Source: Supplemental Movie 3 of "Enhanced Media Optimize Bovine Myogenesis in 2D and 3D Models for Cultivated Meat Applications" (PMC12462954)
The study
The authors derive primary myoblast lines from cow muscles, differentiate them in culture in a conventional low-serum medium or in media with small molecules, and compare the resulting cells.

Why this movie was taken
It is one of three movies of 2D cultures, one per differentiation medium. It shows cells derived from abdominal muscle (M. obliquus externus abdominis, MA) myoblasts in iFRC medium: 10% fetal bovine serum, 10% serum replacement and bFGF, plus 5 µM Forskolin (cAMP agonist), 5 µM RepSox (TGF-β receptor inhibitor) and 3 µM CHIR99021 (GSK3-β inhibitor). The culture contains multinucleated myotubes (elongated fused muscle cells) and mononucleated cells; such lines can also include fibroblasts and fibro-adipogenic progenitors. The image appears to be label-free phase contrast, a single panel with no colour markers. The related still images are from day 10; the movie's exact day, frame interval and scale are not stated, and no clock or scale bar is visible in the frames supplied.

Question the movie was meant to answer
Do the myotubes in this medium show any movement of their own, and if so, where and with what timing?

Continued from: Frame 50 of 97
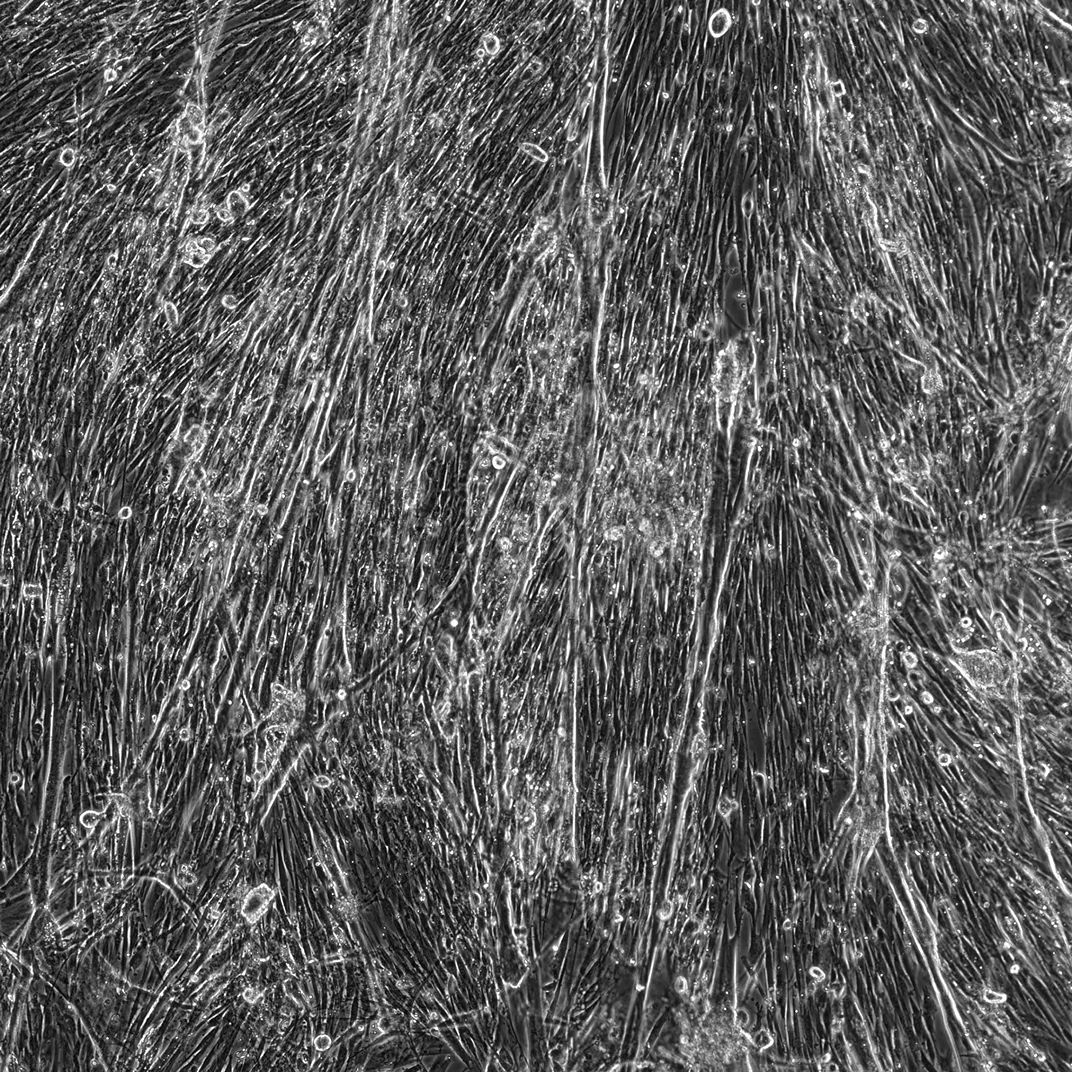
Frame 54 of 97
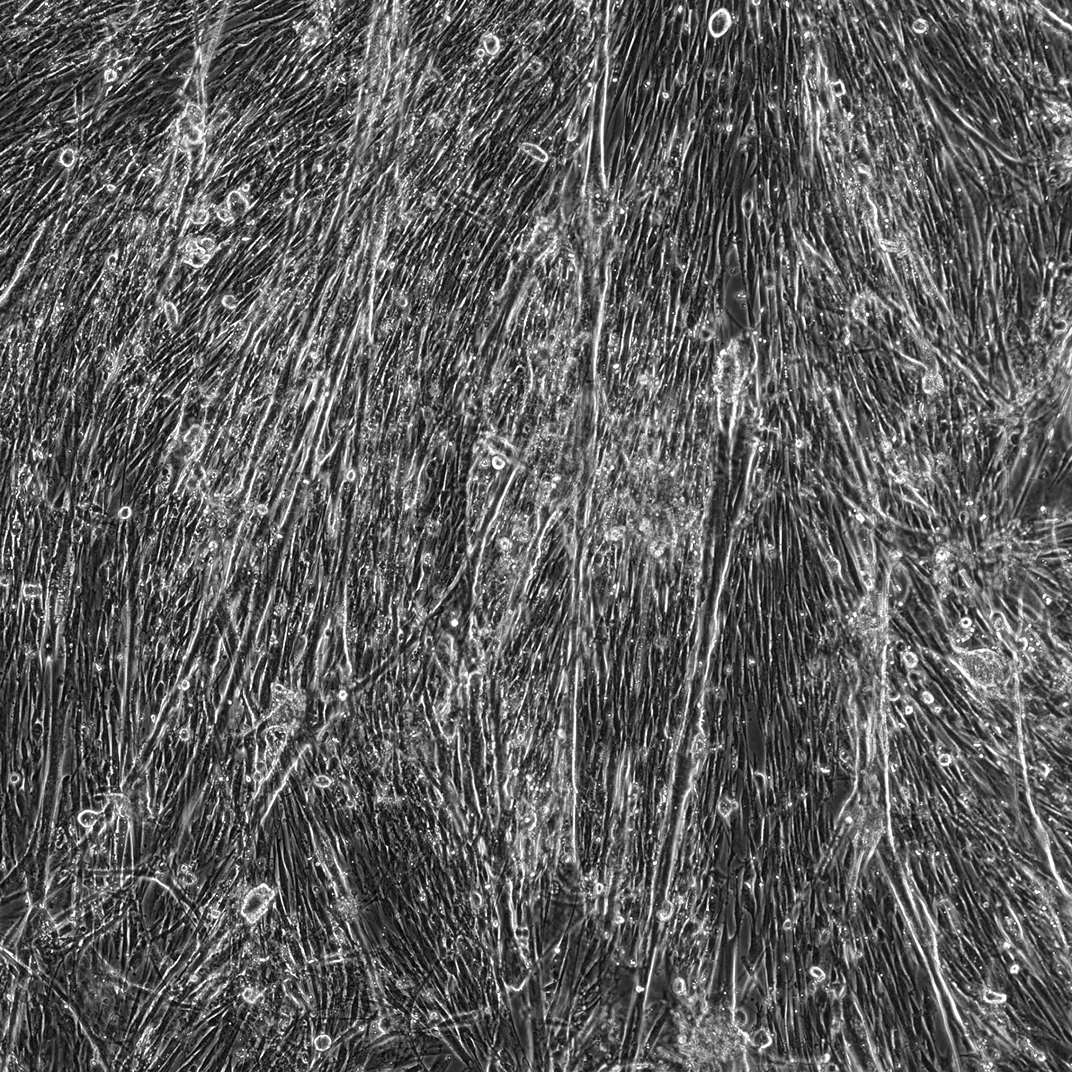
The hub's held contraction now lets go. The junction stays drawn into the field at frames 50–51, then moves back toward the edge in one step at 52, and it lies near the middle of its range by 54. Cables near the opposite edge release in that same step. Holding followed by a sudden release resembles a brief tetanus ending as calcium falls, although twitches repeated faster than the sampling would look the same.

The thick myotube does not keep step. It partly lengthens at 51, before the hub releases, shortens again slightly at 52 and is longer at 53. The myotubes therefore appear to form at least two contractile groups, one including the hub and the other the thick myotube, that often but not always fire together.

The granular end and side process move with these changes by amounts well above those of the still spindle cells. The smooth patch just beyond the end, probably a thin spread cell or bare dish, may allow that end some freedom. This myotube is neither silent nor held rigid.

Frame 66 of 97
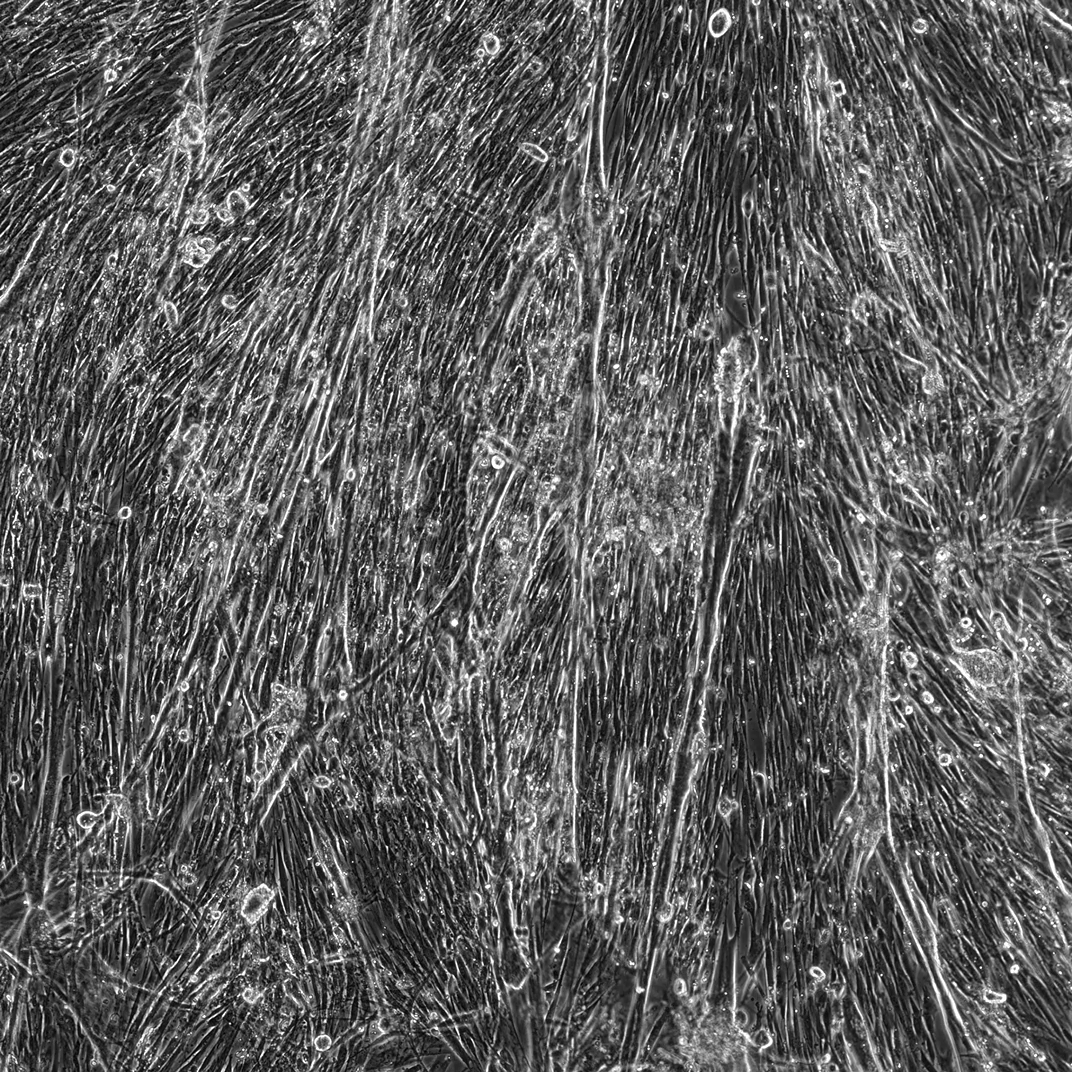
The myotubes run through a rapid series of contractions. The hub is pulled into the field around frames 57, 59–60, 62 and 64, each time moving back toward the edge within one or two frames, and it is out again at 65–66. The thick myotube shortens clearly at 57, 59 and 64, but it barely responds at 62 and has already lengthened at 60 while the hub is still inward. By 65–66 it has become longer and its granular end has moved toward the smooth patch.

The pulls come at spacings of two to three frames, close to the limit of the sampling, so the true rate may be higher. A series this fast fits repeated calcium release and re-uptake, and no crawling cell would reverse so often.

Mature muscle fibres are expected to be electrically independent, but cultured rat myotubes can fire in near-synchronous bursts, attributed to electrical coupling or incomplete fusion [PMC5095645]. That fits the mostly shared timing here, with occasional skipped responses if coupling is weak. The movie does not test it.

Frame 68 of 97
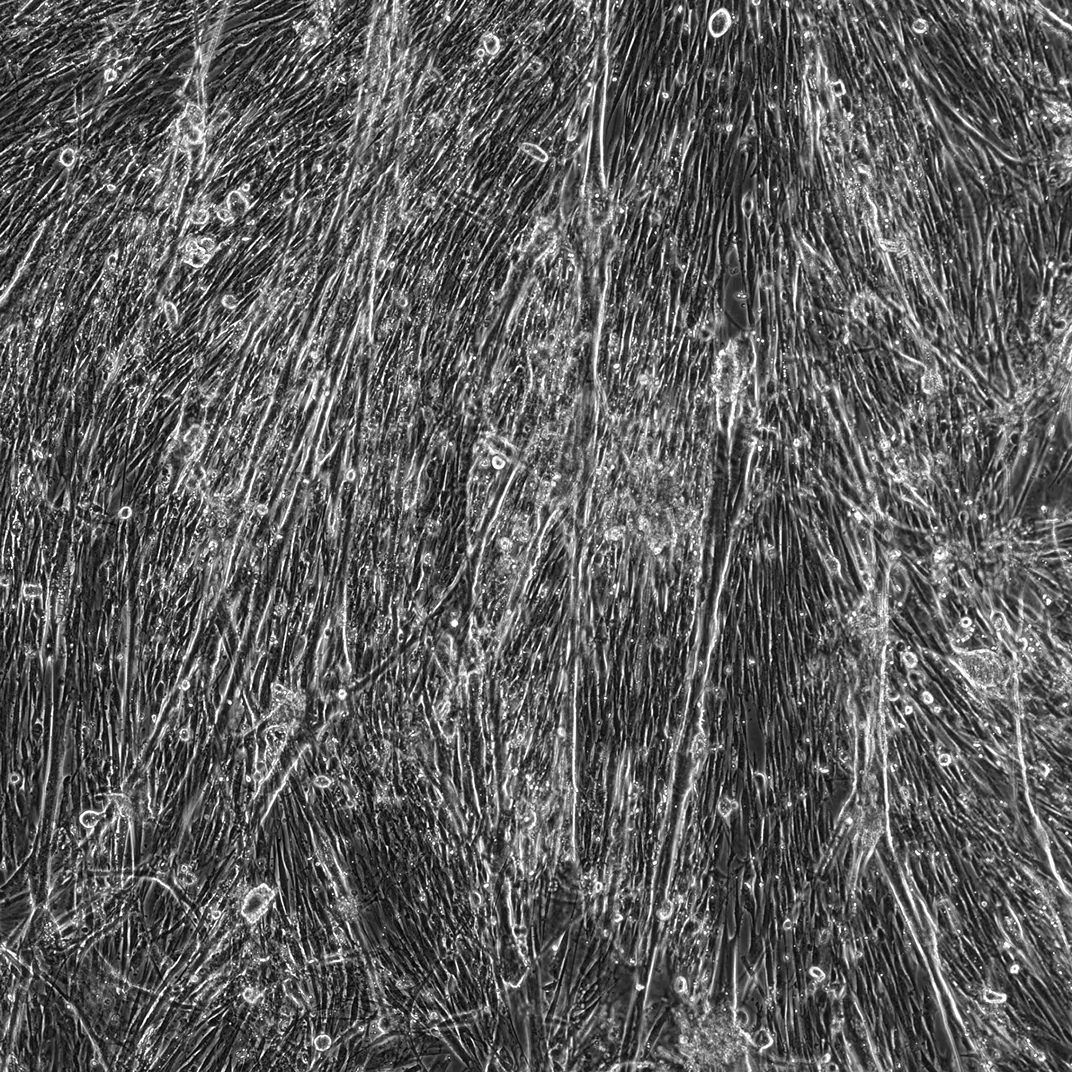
The myotubes contract together after two frames in a lengthened state. Nothing much changes from 66 to 67; then, within a single frame step, the thick myotube shortens, the hub is drawn into the field and the cables near the opposite edge shift too. The hub's junction, the ring-shaped body and the arched strand move away from the imaged edge, the reverse of the outward excursion seen at frame 27. The granular end swings back from the smooth patch, and the small rounded body beside the side process is carried inward.

About a third of the field moves measurably in this step, while the spindle domains between the cables stay still. A focus change would have altered those domains as well, so the thick myotube is contracting and not merely blurring.

So abrupt an onset favours excitation and calcium release in several myotubes within one frame. A common trigger need not be outside the cells: electrical spread through coupled myotubes would be fast enough, as recorded in rat myotube cultures [PMC5095645]. The release is not yet visible.

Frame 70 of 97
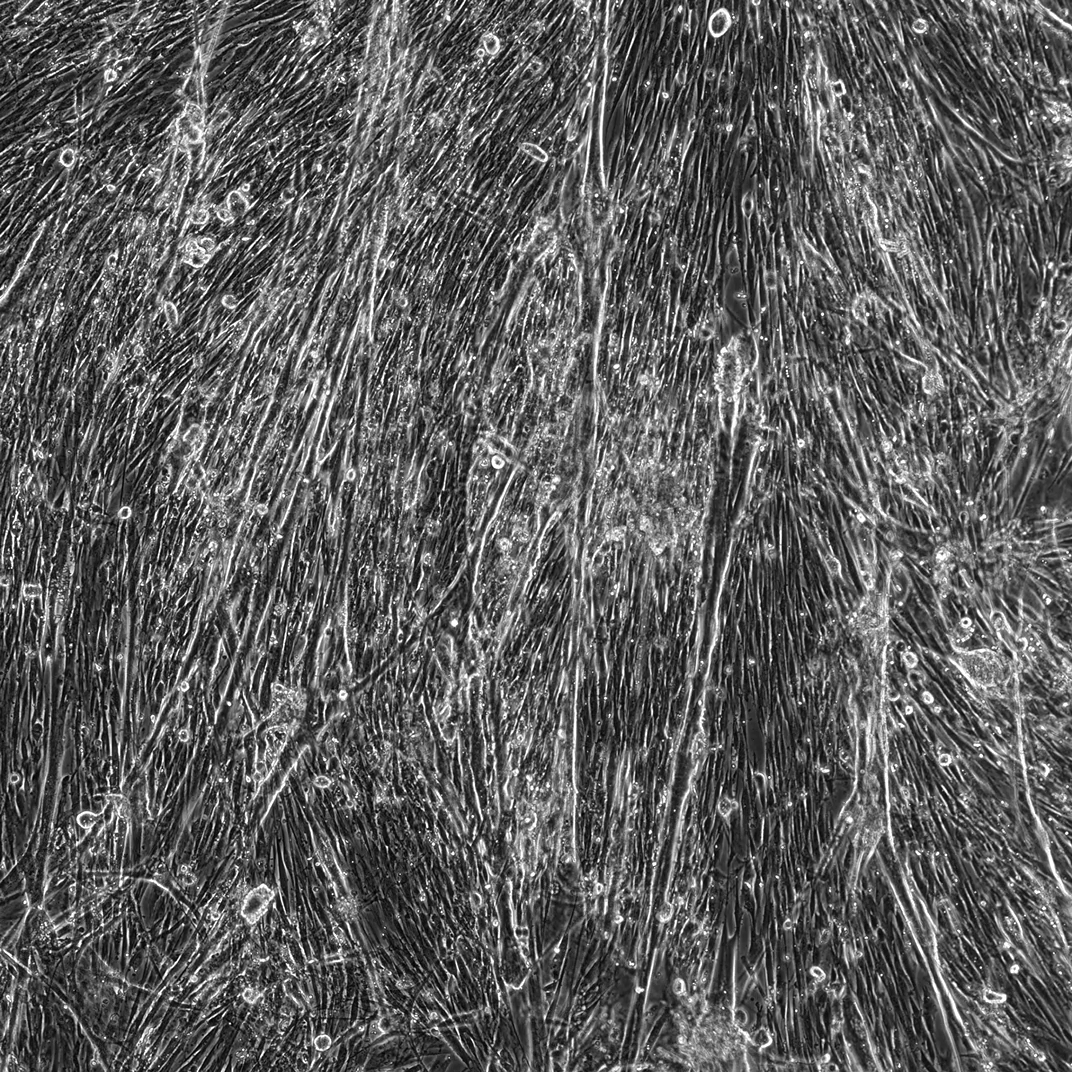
The myotubes relax, but not all in the same step. The thick myotube has partly lengthened by frame 69, and its granular end shifts back toward the smooth patch, while the hub is still drawn into the field. By frame 70 both are released: the hub moves back toward the imaged edge with its ring-shaped body and arched strand, and the thick myotube reaches a longer state than at frame 66. The strands beside the granular end and the cables near the opposite edge follow.

Return within one to two frames fits calcium being pumped back into the sarcoplasmic reticulum, with stretched attachments pulling the cells out again. The earlier release of the thick myotube suggests that its own calcium falls sooner, or that less load holds it short.

This difference weakens the idea of a passive tug through one connected sheet, since the two sites would then release together. It leaves a shared trigger with separate relaxation as the likelier explanation. The spindle domains and the rounded bodies within them remain still, so focus or stage movement does not explain the change.

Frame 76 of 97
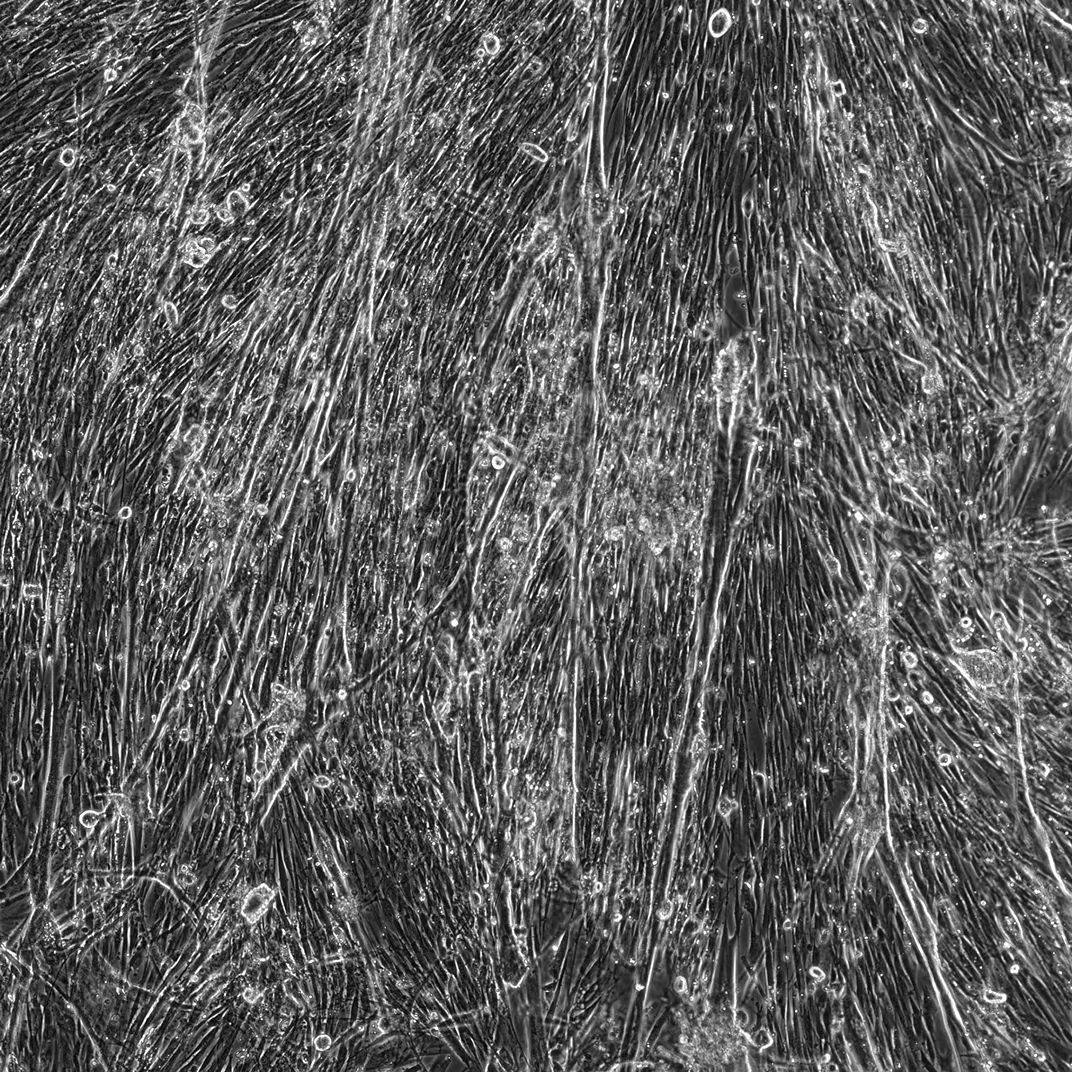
The thick myotube gives small twitches of its own before joining a large shared contraction. It shortens part-way at frame 72, lengthens at 73, shortens again at 74 and lengthens at 75; two other long cables do the same. The hub shows no such alternation. It reaches its outermost position at 71 and then slips slowly inward over the next frames. In the last step everything coincides: the hub is pulled into the field, the thick myotube shortens, its side process shifts and the small rounded body beside it is carried inward.

The small twitches show that the thick myotube can be excited without visibly moving the hub, so it is an active contractile cell and not a passenger. They also separate two groups, one containing the thick myotube and its companion cables, the other containing the hub and the cables near the far edge.

The shared event shows that the groups can still be recruited within one frame. Occasional spread of excitation between incompletely coupled myotubes would explain both patterns, though coincidence of separate rhythms remains possible. The spindle domains stay still.

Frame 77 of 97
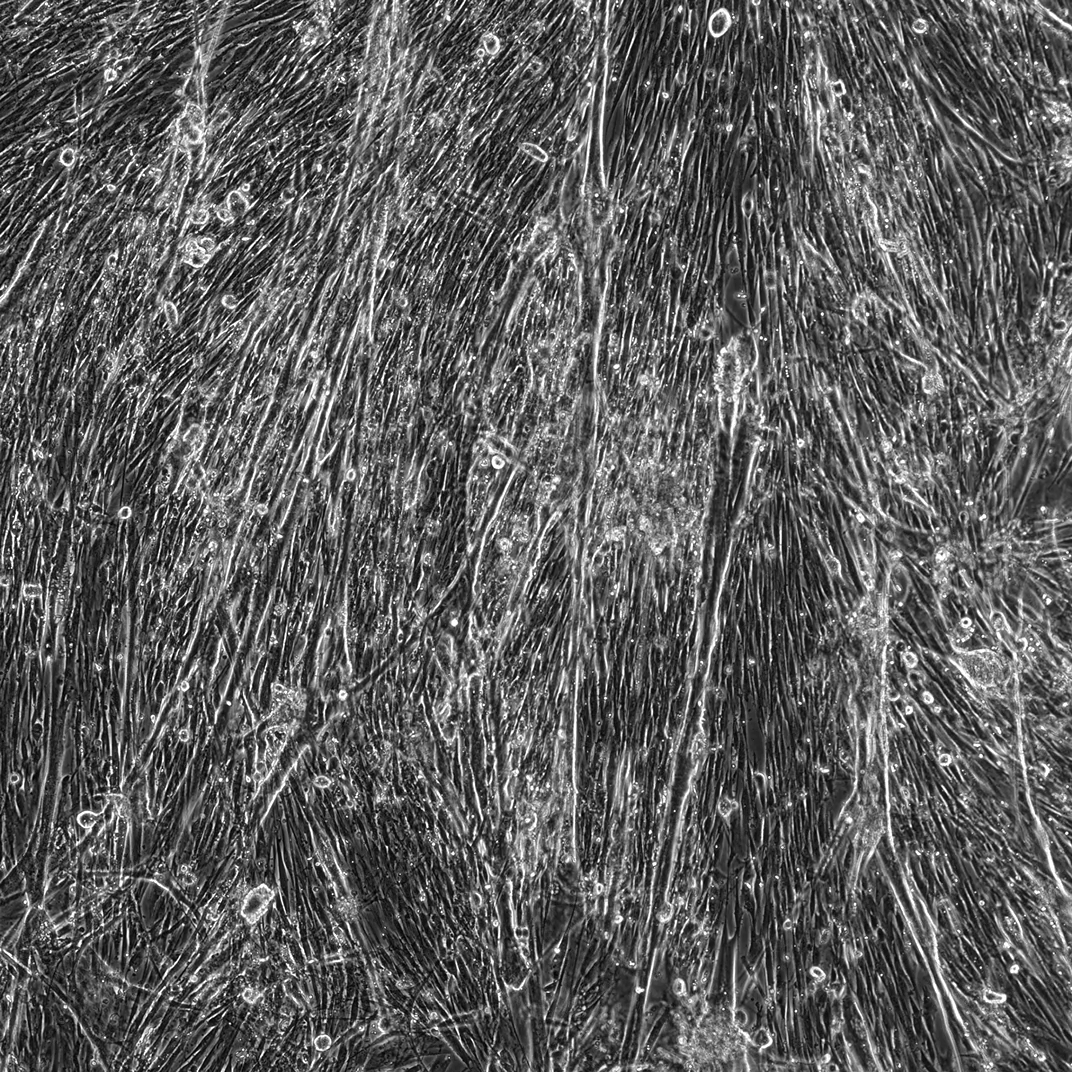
The myotubes relax together now, closing the contraction that began one step earlier. The thick myotube lengthens, and its granular end, its side process and the small rounded body beside it all swing outward by similar small amounts. In the same step the hub moves back toward the imaged edge, carrying the ring-shaped body and arched strand, and cables across the rest of the field shift as well. The spindle domains between them hold still.

Recoil this fast fits calcium being pumped back into the sarcoplasmic reticulum, so that myosin lets go and stretched attachments pull the cells back. Unfused cells rarely release traction so abruptly. The granular end moves as far as the flank, so it is not a fixed anchor against which the rest of the myotube pulls.

Contraction and release have each taken no more than one frame here, at the hub and at the thick myotube alike. Shared excitation followed by relaxation in each myotube is the simplest account, but a conduction delay shorter than a frame would be invisible, and the trigger itself is not imaged.

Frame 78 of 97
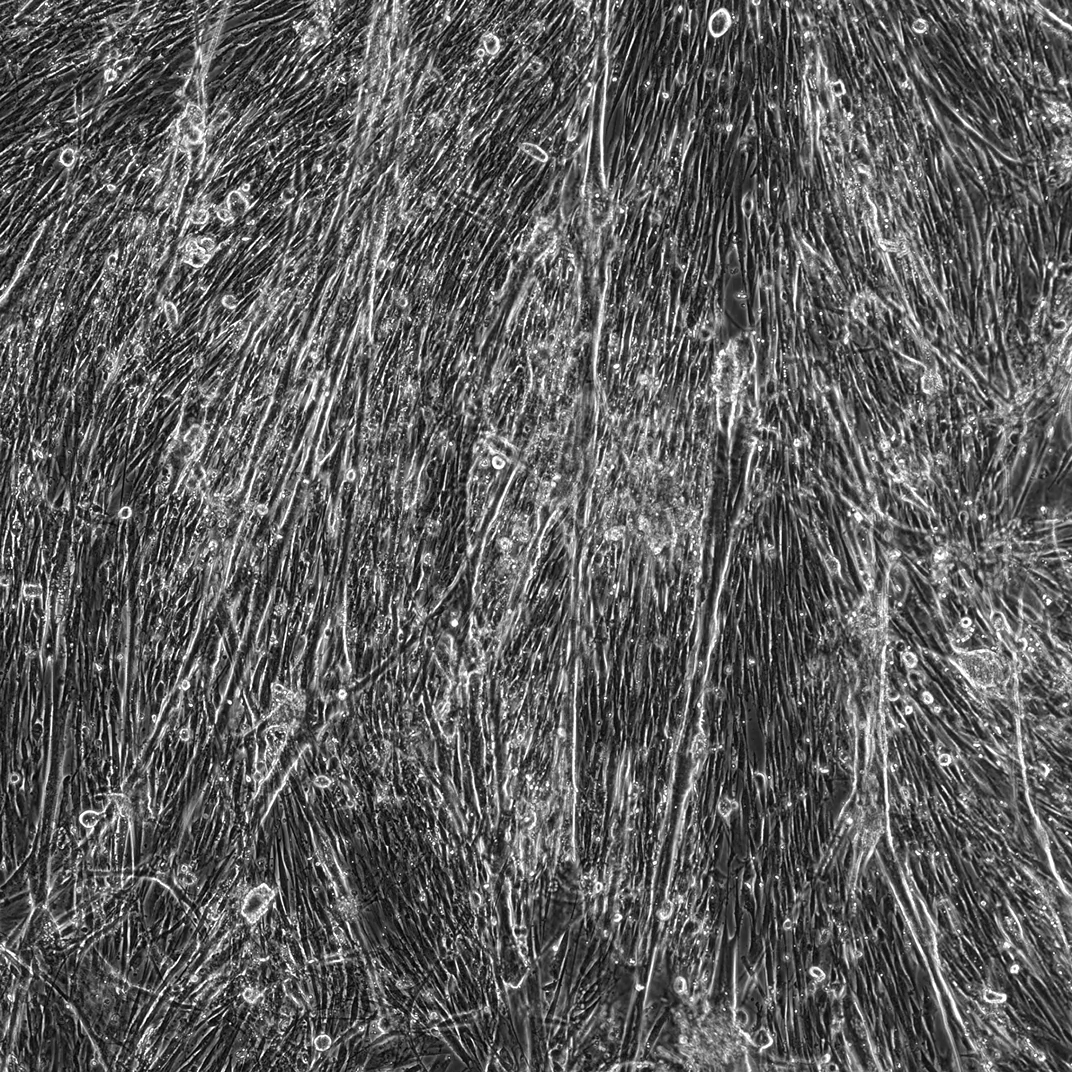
The thick myotube contracts again only one step after releasing. Its granular end, side process and flank swing back in, and the small rounded body beside the process is carried inward again. The hub clearly pulls too: its junction, ring-shaped body and arched strand move into the field. About a third of the field shifts measurably in this step, including the cables near the opposite edge, while the spindle domains hold still, so drift is unlikely.

Two contractions two frames apart are the fastest repetition that this sampling can resolve. Similar close pairs occurred earlier, so this is part of an irregular pattern rather than a new phase. In muscle, closely spaced releases of calcium can summate force, but the thick myotube shortens to about the same length as it did at frame 76, so summation is not evident here.

Near-simultaneous shortening at distant cables again points to a shared trigger, such as electrical spread between coupled myotubes. That remains an inference, because neither membrane potential nor calcium is visible. The new relaxation is not yet visible.

